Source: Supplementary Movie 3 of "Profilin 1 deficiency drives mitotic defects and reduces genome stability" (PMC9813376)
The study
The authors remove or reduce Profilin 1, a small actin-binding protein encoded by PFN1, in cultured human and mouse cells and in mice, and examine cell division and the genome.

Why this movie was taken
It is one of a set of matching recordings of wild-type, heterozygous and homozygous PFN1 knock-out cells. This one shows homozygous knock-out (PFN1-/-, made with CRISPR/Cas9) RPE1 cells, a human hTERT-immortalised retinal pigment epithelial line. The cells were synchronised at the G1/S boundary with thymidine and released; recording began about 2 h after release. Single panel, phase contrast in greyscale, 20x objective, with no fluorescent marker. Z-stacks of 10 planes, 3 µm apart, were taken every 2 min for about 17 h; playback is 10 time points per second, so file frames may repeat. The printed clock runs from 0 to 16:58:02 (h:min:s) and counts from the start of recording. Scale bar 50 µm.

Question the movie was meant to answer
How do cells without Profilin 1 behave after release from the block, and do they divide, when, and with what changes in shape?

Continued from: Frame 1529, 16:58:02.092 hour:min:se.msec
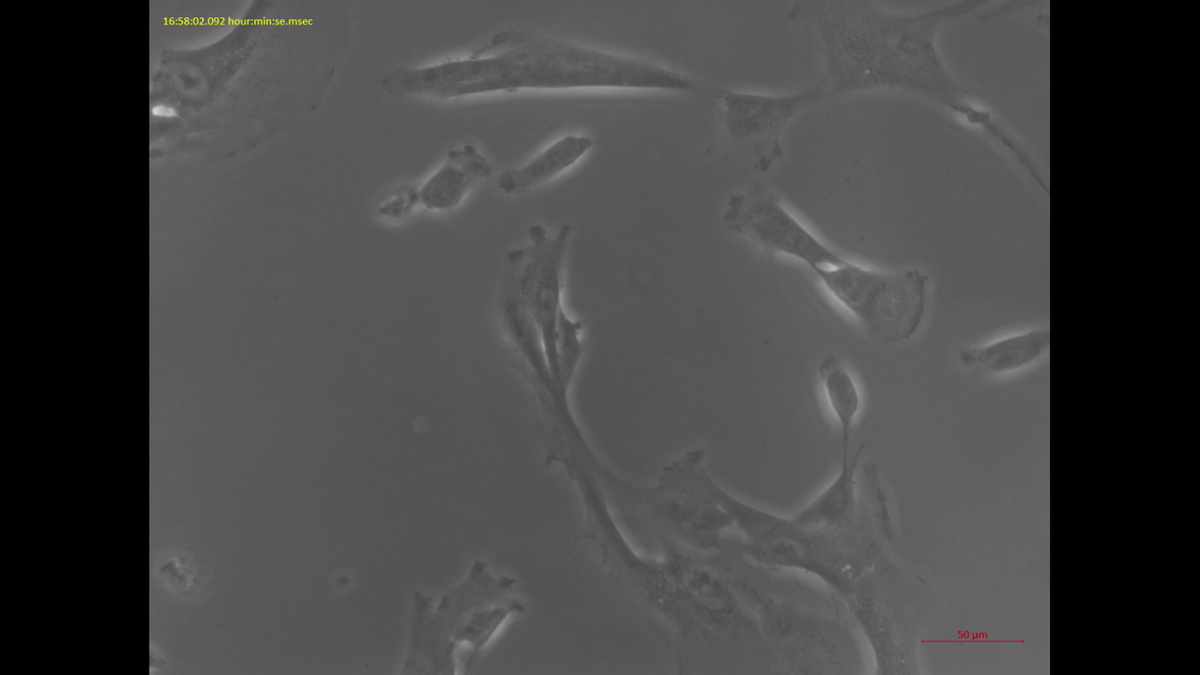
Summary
RPE1 cells divide by loosening their adhesions, rounding under cortical tension, cleaving with an actomyosin ring, then respreading and separating. Without Profilin 1, which normally supplies polymerisable actin, a minority of cells still rounded and furrowed. Six cleavages were seen, at 0:58, 3:06, 3:30, 4:32, 5:28 (partly outside the field edge) and 6:26. Where timing was clear, rounding to furrowing took about 15–30 minutes, and daughters usually flattened within another half hour.

Separation was slow in the pairs that could be followed. The 3:06 daughters parted at 6:50 and the 4:32 daughters at 9:30, about 3 h 45 min and 5 h after furrowing, each on a long thinning bridge. The 6:26 daughters probably parted by 10:22. Other joined bodies, parting at 5:28, 5:44 and 15:24, were probably interphase neighbours. Throughout, cells ruffled, crawled and released tails suddenly, so other profilins or profilin-independent assembly probably sustain actin turnover. No furrow appeared after 6:26; several undivided cells only compacted or briefly rounded, then respread.

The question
Cells without Profilin 1 can divide, about 3–8.5 hours after release, with full rounding, apparently symmetric cleavage and rapid respreading. The frames at 3:06 and 6:26 show this best. Cells that rounded fully were not grossly delayed: wild-type cells in the matching recording also went from rounding to furrow in roughly 15–30 minutes. The differences lie before and after. Wild-type cells kept dividing as late as about 13:20, whereas most cells here never entered a recognisable mitosis. Brief rounding, as in the upper-right cell at 4:40, could be failed mitotic entry, but a nucleus seemed to persist and tail release often explains it. After cleavage, sisters stayed linked for hours. The wild-type field is too crowded to time release, and phase contrast cannot resolve midbodies or segregation.

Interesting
First, daughters may rely on migration to separate. Profilin 1 loss in chondrocytes leaves furrowing intact but impairs traction and abscission, giving binucleate cells (PMC9730121). Traction can break bridges in fibroblasts lacking midbodies (PMC5823655), yet bridge tension delays ESCRT-dependent abscission in HeLa cells (PMC9730121). The bridge at 6:26 lengthened between ruffling ends before both cells recoiled, so traction may be rescuing slow abscission or delaying it. Confidence is moderate for traction and low for its consequence, since interphase contacts also thin and snap. Labelled tubulin and CHMP4B, with migration blocked on micropatterns, would test it.

Second, the 3:06 and 3:30 daughters lay along the mother's former axis, suggesting that adhesion cues to the spindle survive Profilin 1 loss. Confidence is low to moderate with so few cells. Spindle imaging on oriented micropatterns, with retraction fibres cut by laser, would test it.

Third, the missing later divisions could mean stalling in G2 or G1, or failure to round. A small, sparse field and imperfect synchrony may contribute, since wild-type cells also divided unexpectedly early; confidence is low to moderate. FUCCI reporters, p53/p21 staining, a chromatin marker in cells that round briefly, and large-field counts would distinguish these.

